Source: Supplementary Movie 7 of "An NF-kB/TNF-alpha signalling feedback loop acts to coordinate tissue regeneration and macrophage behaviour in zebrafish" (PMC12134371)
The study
The authors cut the tailfin of living, anaesthetised zebrafish larvae behind the notochord, film macrophages near the wound, and test what NF-kB and TNF-alpha signalling do in macrophage behaviour and fin regrowth.

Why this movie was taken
It is the JSH-23 condition in a set that also has an untreated-inhibitor control (DMSO) and another NF-kB inhibitor, filmed in other movies. JSH-23 (300 µM, added immediately after amputation) blocks nuclear entry of the NF-kB subunit p65. Larvae were 3 days old according to the figure legend (the methods say 2 days). Red is mCherry in macrophages (fms:gal4; UAS:NfsB-mCherry). There is one panel, with the injury at the bottom. Scale bar 50 µm. The printed clock starts at 0:00:00 and ends at nearly 8 h (small digits, probably 7:50:40), over 91 frames, so about 5 min apart. Whether clock zero is the moment of cutting is not stated.

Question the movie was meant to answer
How do macrophages move and distribute themselves in the injured tail when p65 nuclear entry is inhibited?

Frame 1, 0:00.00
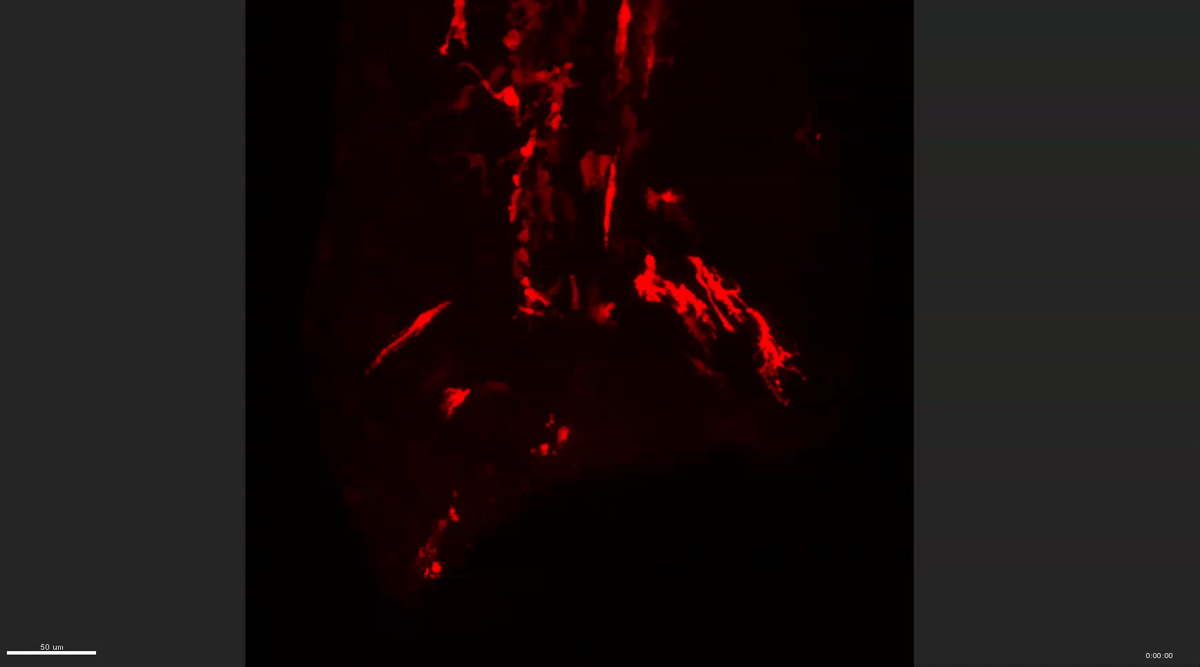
The amputated fin fold is a thin double sheet of epidermis around mesenchyme and actinotrichia, collagen-rich fibrils that stiffen the larval fold before bony rays form and guide its migrating mesenchyme (PMC5805328); macrophages reach it from the trunk and local tissue. In larval zebrafish, a cut releases hydrogen peroxide, damage signals and chemokines; neutrophils and then macrophages arrive, clear debris and help the fin regrow. On activation, NF-kB enters the nucleus and drives inflammatory genes, including TNF-alpha. JSH-23 blocks that p65 entry, so the film asks whether macrophages still migrate to, and settle at, the wound.

At clock zero, only a few mCherry-positive cells or fragments lie near the cut edge, which a faint tissue background outlines as a curved margin with a longer flap on one side. Most signal lies farther back, in beaded rows and strands along the trunk tip and in elongated, branched cells in the fin fold beside it. The fold cells slant outward, probably along actinotrichia. The small spots near the edge could be rounded macrophages, ingested material or debris. Because fms can also be active in xanthophores, some branched or linear cells may be pigment cells, and stray expression in fin mesenchyme is possible; sustained movement would favour macrophages. One frame cannot show recruitment or a drug effect, especially with the time since cutting unstated.

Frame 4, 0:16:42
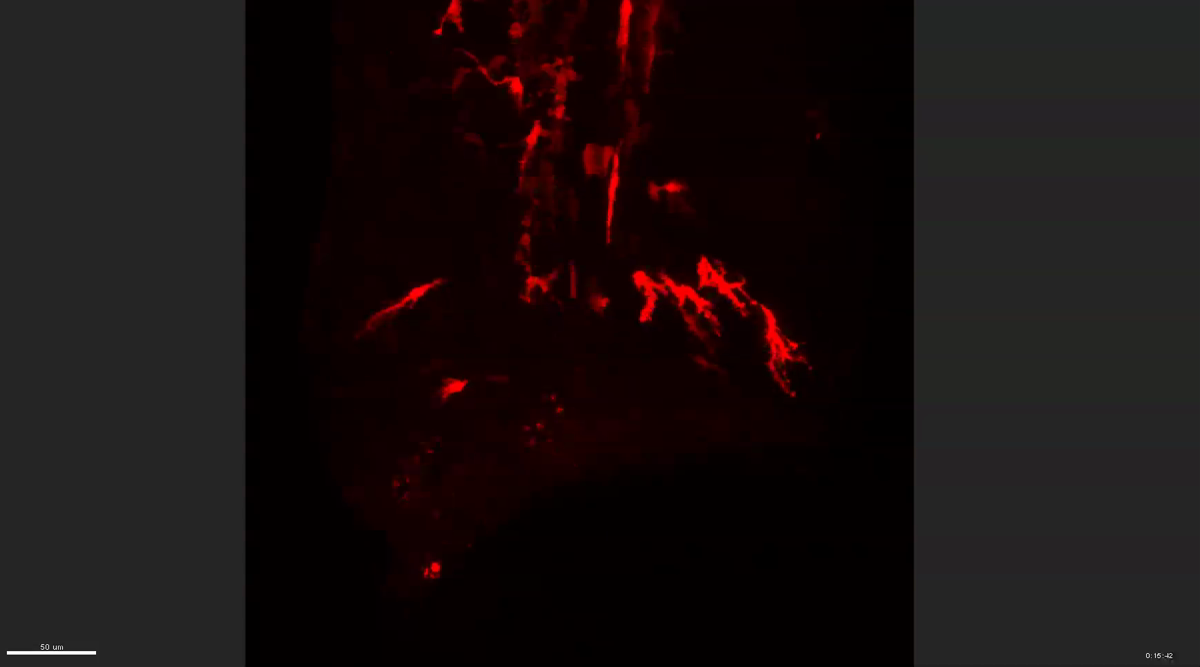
The first movement is beside the trunk tip, where either a branched fold cell or a macrophage lying over it is reaching toward the wound. A lobe on the trunk side of the innermost fold cell shrinks, and a thick arm then appears on its wound-facing side and shortens slightly. This could be one cell swapping protrusions or a separate macrophage crawling across. Its neighbour loses a long, thin wound-facing process and gathers into a compact, knobbly body on the trunk side, which has the same two readings. Changes of this kind within minutes probably reflect actin-driven protrusion and retraction. Protrusion therefore continues in JSH-23, as might be expected if it relies on existing actin machinery rather than new NF-kB-driven transcription.

Nearer the cut, two spotted clusters break into smaller, dimmer, scattered dots, while one bright spot persists at the edge. This could be macrophage fragmentation, dispersing debris, or vesicle-filled cells leaving the focal plane; coarse image compression may exaggerate the fading. No intact macrophage visibly reaches the edge. The rows along the trunk largely hold their arrangement, sharing a slight shift with the tissue. Some 16 minutes is too short to call recruitment impaired.

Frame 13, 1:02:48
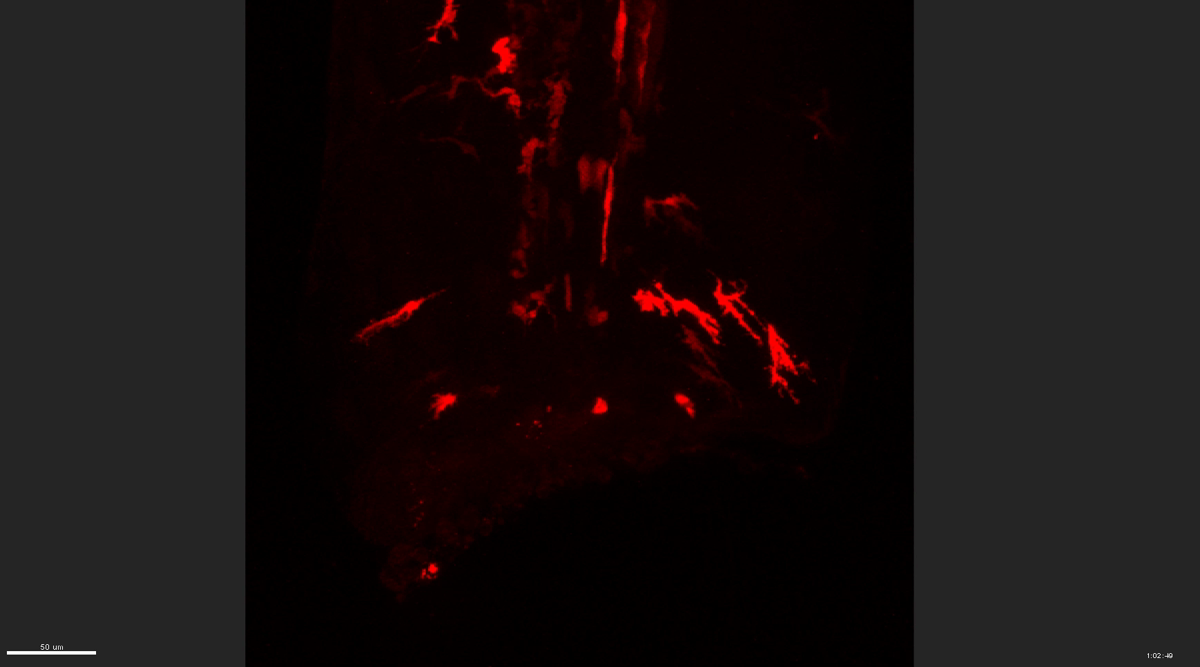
Macrophages are now migrating toward the wound, so blocking p65 nuclear entry has not abolished movement or wound-directed travel. The thick arm beside the trunk tip detaches from the branched cells, which identifies it as a separate macrophage. It rounds up and travels steadily some 40-50 µm wound-ward in about 40 minutes, drifting toward the midline. Later a second cell emerges as a three-pronged body and covers a similar distance in about 10 minutes, roughly 4 µm/min, then becomes compact. They now sit about 25 and 35 µm short of the cut edge.

The speed and shape cycling suggest amoeboid crawling, with protrusions extended and then drawn in, probably guided by existing wound cues. Such a response could run without new NF-kB-driven transcription, although the film does not show how completely p65 is blocked. Another bright macrophage has entered from farther up the trunk. The remaining branched cells keep their positions, so only some cells are mobilised. This movie alone cannot say whether numbers or speed are normal.

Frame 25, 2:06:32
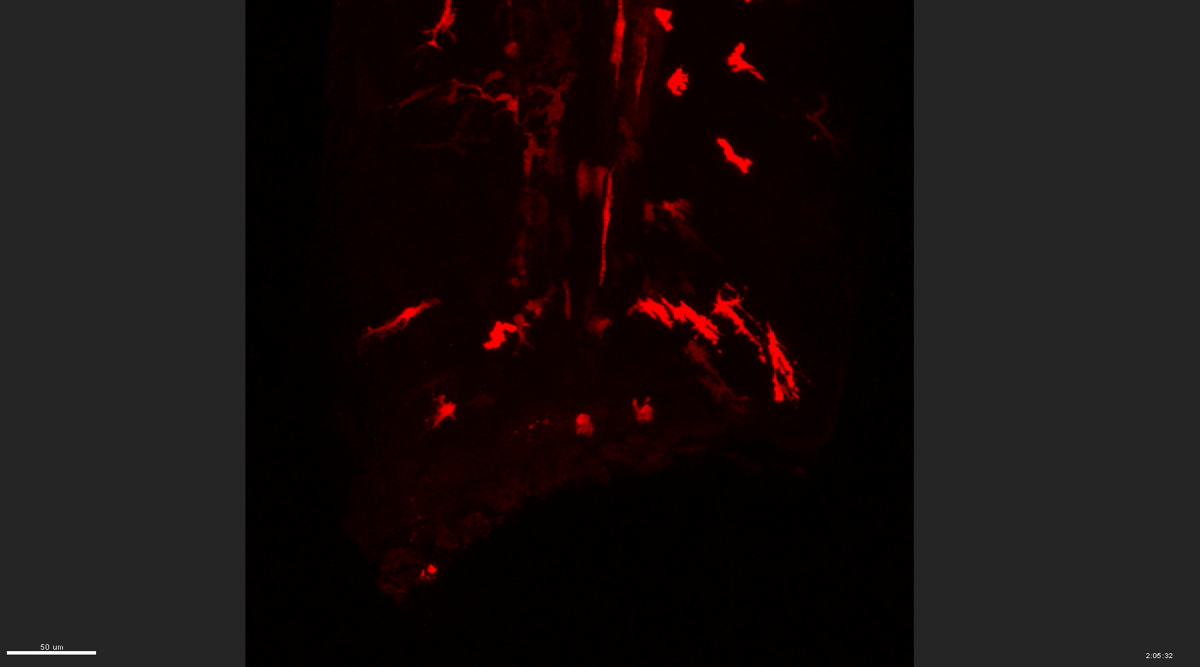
Macrophages are now being recruited from farther up the body, so blocking p65 nuclear entry still permits sustained, directed migration. The macrophage that had entered from up the trunk crawls along its flank for about 150 µm in roughly an hour, at up to about 4 µm/min, cycling between stretched and lobed shapes. It slows sharply at the trunk tip, perhaps because the tissue changes there or local cues retain it. Several more bright, compact macrophages enter on the other side and advance into the fin fold.

The two nearest the cut mainly patrol parallel to it: one elongates sideways, nearly touches the other, then separates. Both stay about 30 µm short of the edge.

The branched fold cells keep their order while flickering at their tips. Similar slanted, branched cells lie in the study's uninjured control fin, so these are probably residents: sessile macrophages, xanthophores or mesenchyme. They and the trunk tip together slide some 3-5 µm toward the cut while the margin stays fixed. The tissue behind the margin may be shortening, as the trunk does after tail excision in larvae (PMC6167316), or tilting; the shift is small beside the crawling. The unmoving spot at the edge favours debris.

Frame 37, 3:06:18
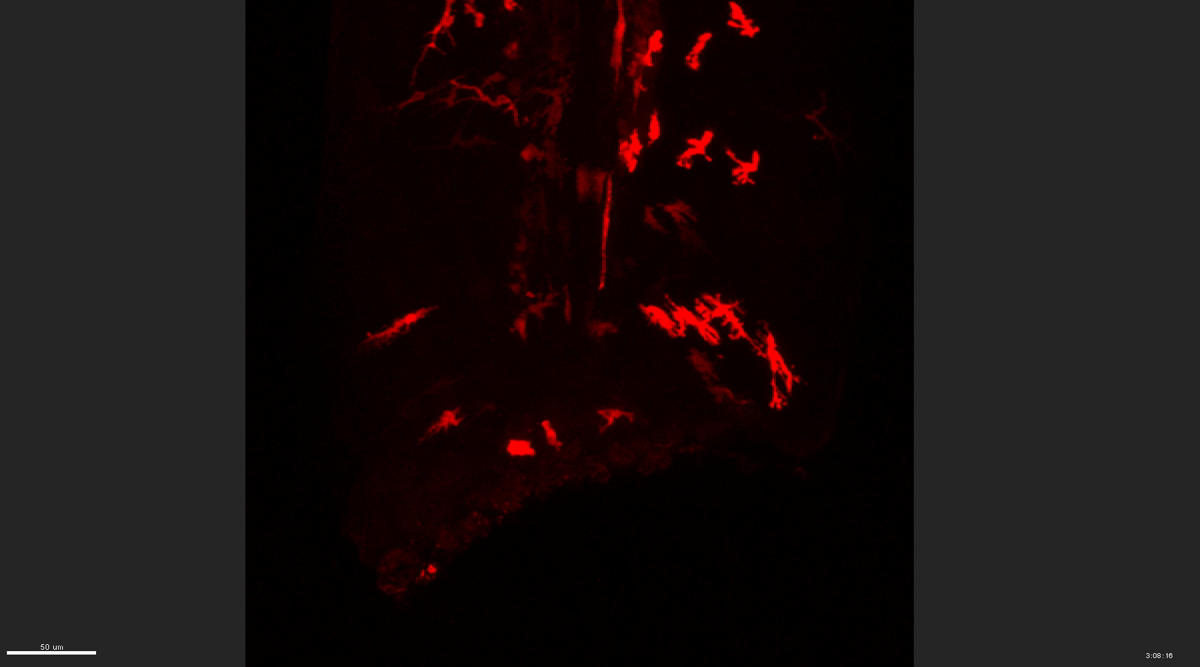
Macrophages are still reaching the wound region about three hours in, so JSH-23 has not blocked the last stretch of migration. The macrophage that stalled at the trunk tip was only pausing: after some minutes it sets off toward the cut and covers about 40 µm in some 10 minutes, near its earlier top speed. It then stops beside the two patrolling macrophages and turns compact. Such stop-and-go travel probably reflects repolarisation toward a wound cue, then arrest where the cue or tissue changes. The patrolling pair shift 15-25 µm along the margin, and all three remain roughly 25-30 µm or more short of it.

On the other flank, more macrophages enter from up the trunk and keep reshaping, but most linger there. One crawls on to the branched fold cells and becomes indistinguishable from them, so that cluster may include arriving macrophages as well as sessile cells. Recruitment is therefore uneven, with supply from the trunk outpacing arrival near the cut. Whether NF-kB inhibition causes that lag needs the DMSO movie.

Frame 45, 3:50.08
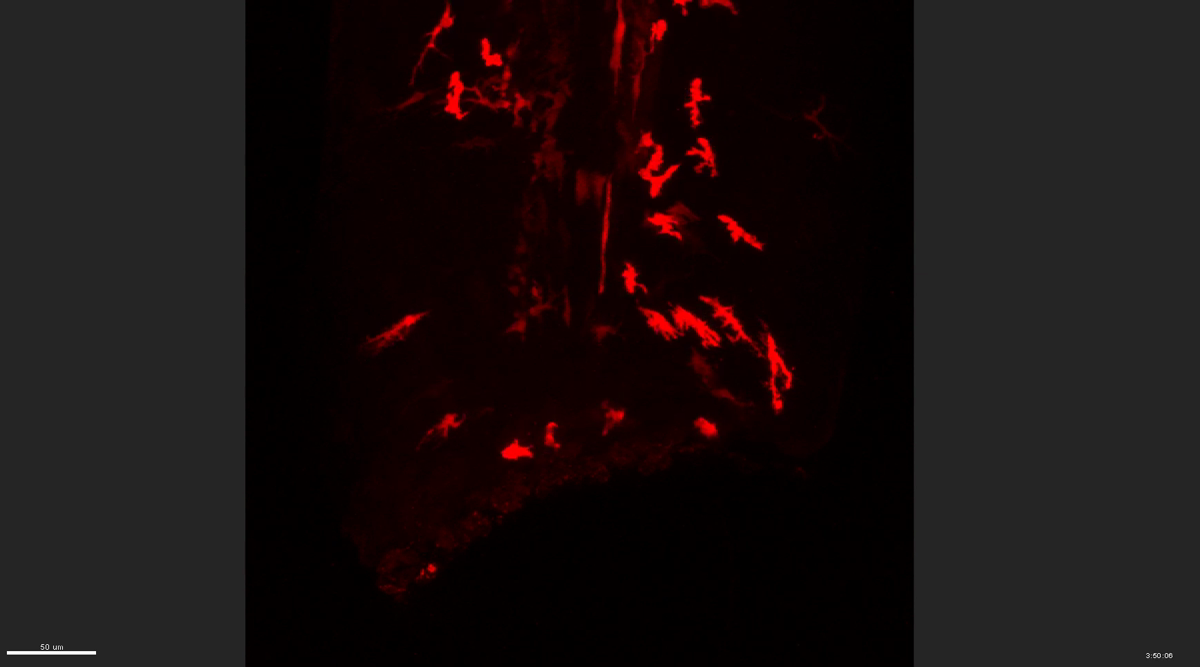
Macrophages are now advancing toward the wound in staggered succession, so the supply from the trunk has not stalled under JSH-23. One bright cell separates from the branched fold cells, stretches wound-ward and covers some 50 µm in about 20 minutes. It then rounds up and stays roughly 10-15 µm from the cut, the nearest approach by an intact macrophage so far. The fold cells it leaves remain in their slanted rows, supporting the view that this cluster mixes sessile cells with macrophages passing through.

Behind it, the lead macrophage on the trunk flank moves about 70 µm down the trunk in bursts near 4 µm/min, then pauses beside the fold cells. Others follow, so lingering up the trunk gives way to advance. Bright macrophages also advance down the other flank past unmoving strands.

The earlier arrivals reshape with little net travel, probably held by local cues or tissue. Long-range guidance and arrest thus both persist, but the degree of p65 block is unknown.

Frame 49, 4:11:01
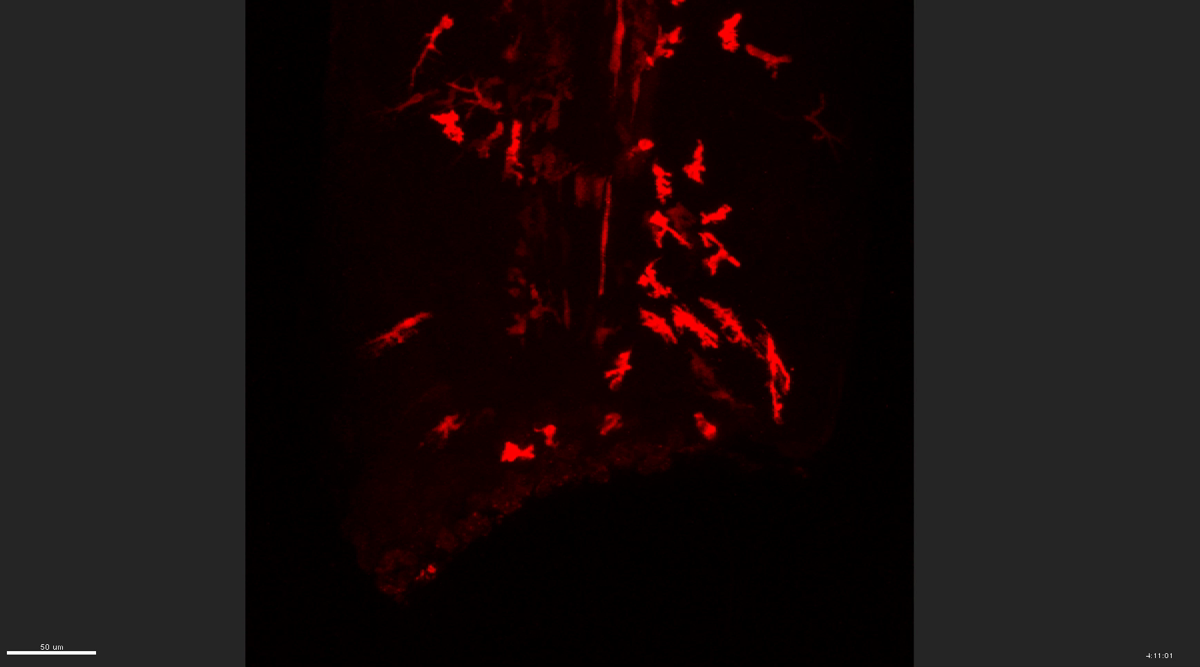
The next macrophage is moving from the trunk tip toward the wound, so successive recruitment continues under JSH-23. It stretches against the innermost branched fold cell, passes round its trunk side, and detaches wound-ward, covering about 50 µm in 21 minutes. The fold cell keeps its place and shape, so this traveller passed a sessile cell rather than arising from one, reinforcing the mixed-population view.

Behind it, macrophages briefly line up end to end along the trunk flank, then separate. They probably share a tissue path or guidance cue, though overlap in depth could exaggerate contact. Farther out, one advances, then seems to turn back about 20 µm, so guidance biases movement without fixing it. On the opposite flank another descends about 50 µm, and new cells enter from up the trunk.

The macrophages nearest the cut change shape but hardly travel. Cells are therefore accumulating mostly behind the margin; whether reduced p65 entry causes this needs DMSO.

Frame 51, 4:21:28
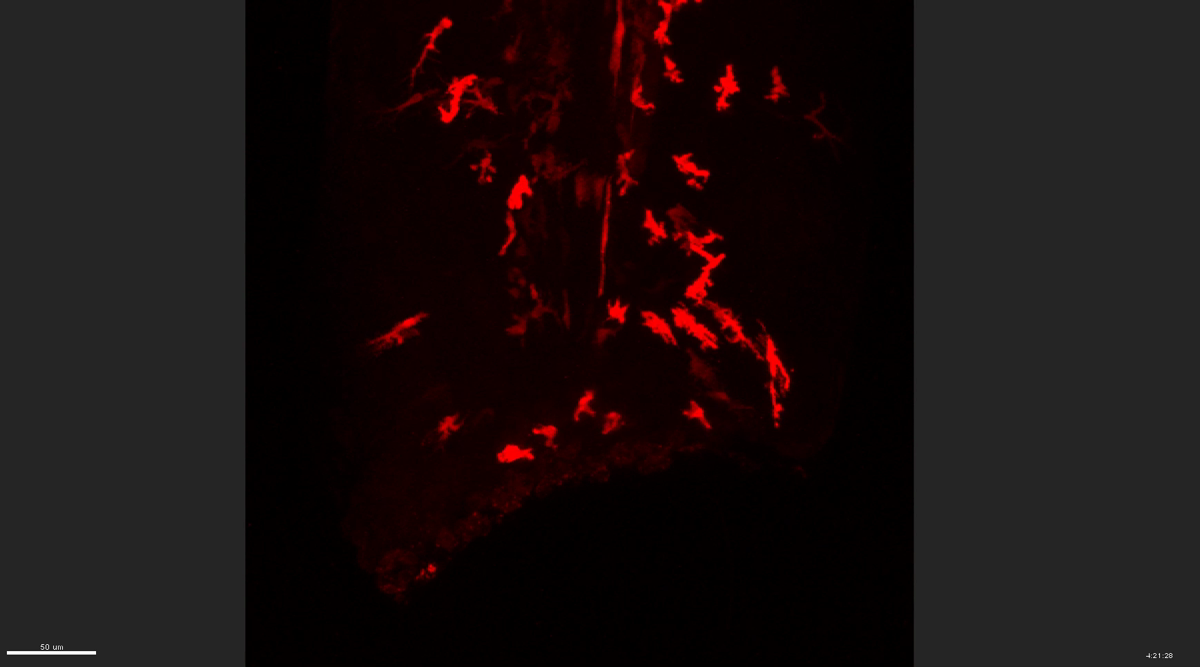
Macrophages keep moving wound-ward along a shared route, so recruitment under JSH-23 now looks like repeated traffic rather than isolated arrivals. The last traveller covers another 25-30 µm, slowing from about 3.5 to 2 µm/min as it joins the group behind the cut. Its successor moves a similar distance around the trunk side of the innermost fold cell, which again stays put. That repetition suggests a permissive gap or persistent cue; following a trail left by the first cell is also possible.

Farther up this flank, several macrophages advance 20-30 µm and others bunch into a touching chain, perhaps slowed by the fold cells ahead. On the opposite flank, a thin, dim body appears apart from a bright macrophage, then stretches wound-ward just ahead of it until the two nearly touch. It is probably a second macrophage on the same path rather than a process of the first. A neighbour instead shifts about 15 µm away from the wound, onto branched cells, so guidance is still imperfect.

The cells nearest the cut only reshape, and none closes the remaining gap to the margin.

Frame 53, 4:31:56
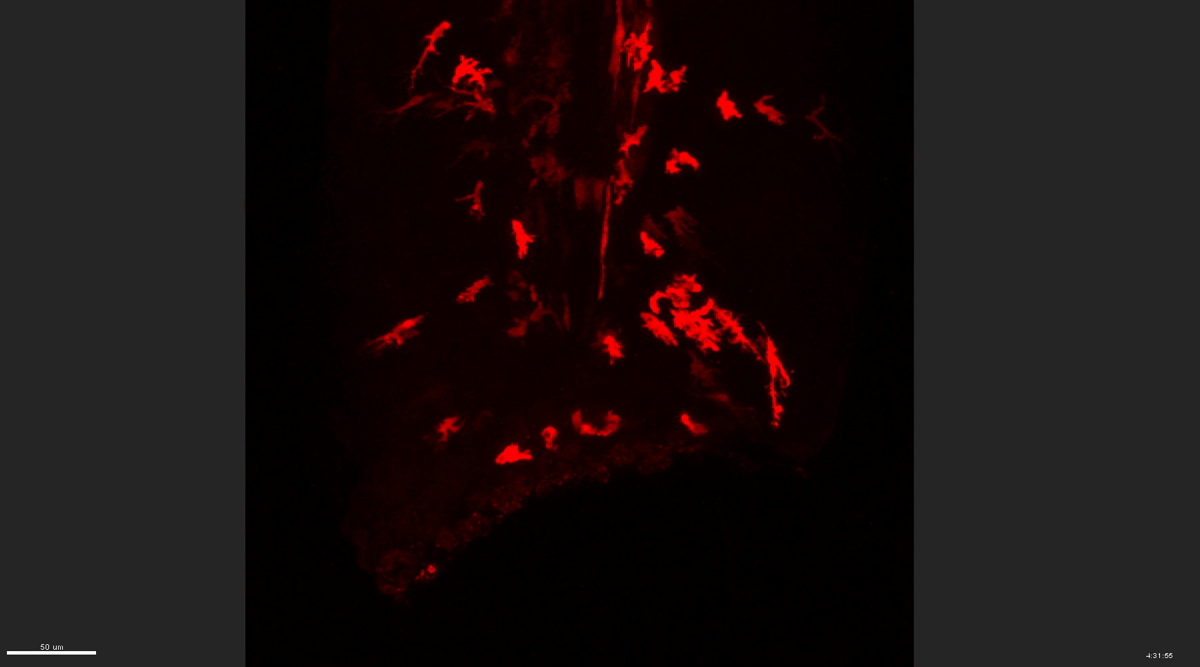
Macrophages keep advancing on both flanks, but on one of them traffic is condensing against the branched fold cells. The touching chain there shifts about 25 µm wound-ward and folds onto the upper side of the fold cells, making a dense cluster in which individuals can no longer be followed. The fold cells keep their rows, so they may act as a physical or adhesive bottleneck, or contact may slow the arrivals; overlap in depth could contribute.

The traveller that passed the innermost fold cell moves another 20 µm, slowing from roughly 3 to 1 µm/min near the trunk tip. On the opposite flank, the thin, dim macrophage shortens, briefly trailing a fine tail, and travels about 35 µm outward and wound-ward, while the brighter cell follows by about 25 µm. More macrophages descend from up the trunk.

Near the cut, two neighbours extend into apparent contact without approaching the margin. Under JSH-23, supply still exceeds final approach, though the drug's contribution remains untested here.

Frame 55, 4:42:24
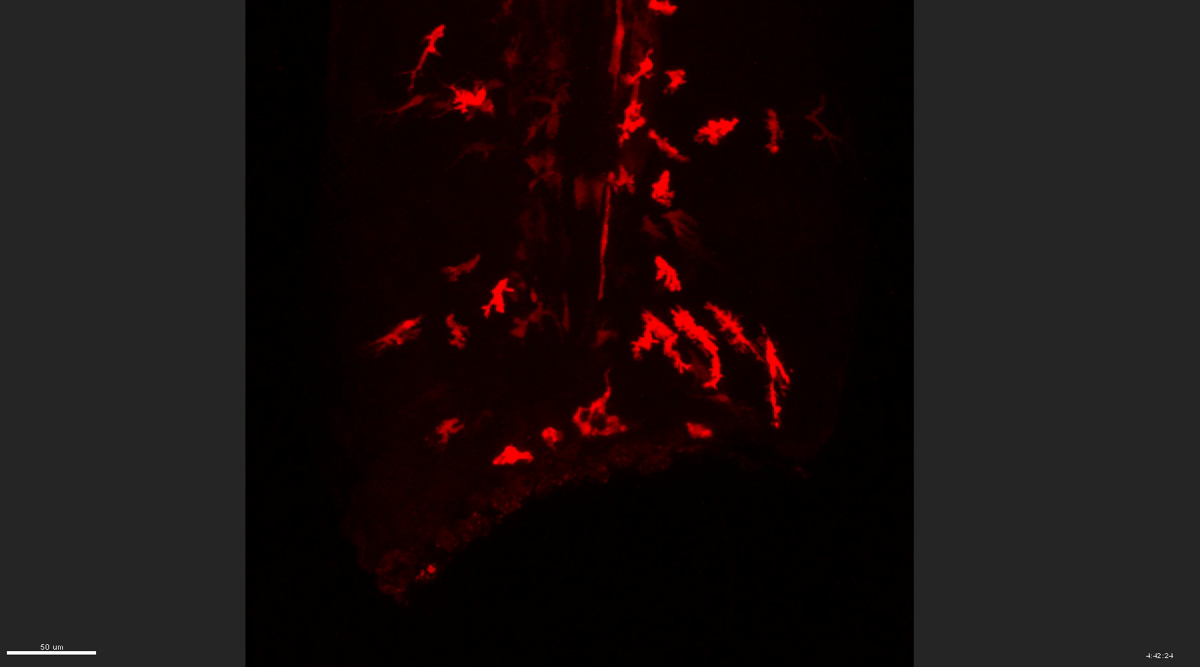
Macrophages are clearing the cluster I described at the branched fold cells, so that bottleneck was temporary. The piled-up mass opens into separate slanted strands, some reaching about 20 µm farther wound-ward. Arriving macrophages have probably slipped between the sessile cells and stretched along the same grain, perhaps guided by collagen rays. Individual cells cannot be traced through the cluster, so sessile cells changing shape could also contribute.

The traveller at the trunk tip had not settled either. It speeds up again, from about 2.5 to perhaps 5 µm/min, and merges visually with the group behind the cut. A thin process points back along its route, probably a tail not yet retracted by rear contraction.

On the opposite flank, three macrophages advance some 25-40 µm in 10 minutes, while another cell enters from up the trunk beside the first flank. Those nearest the cut still mostly reshape. Under JSH-23, supply and motility therefore persist, and newcomers stop at the existing group, short of the margin.

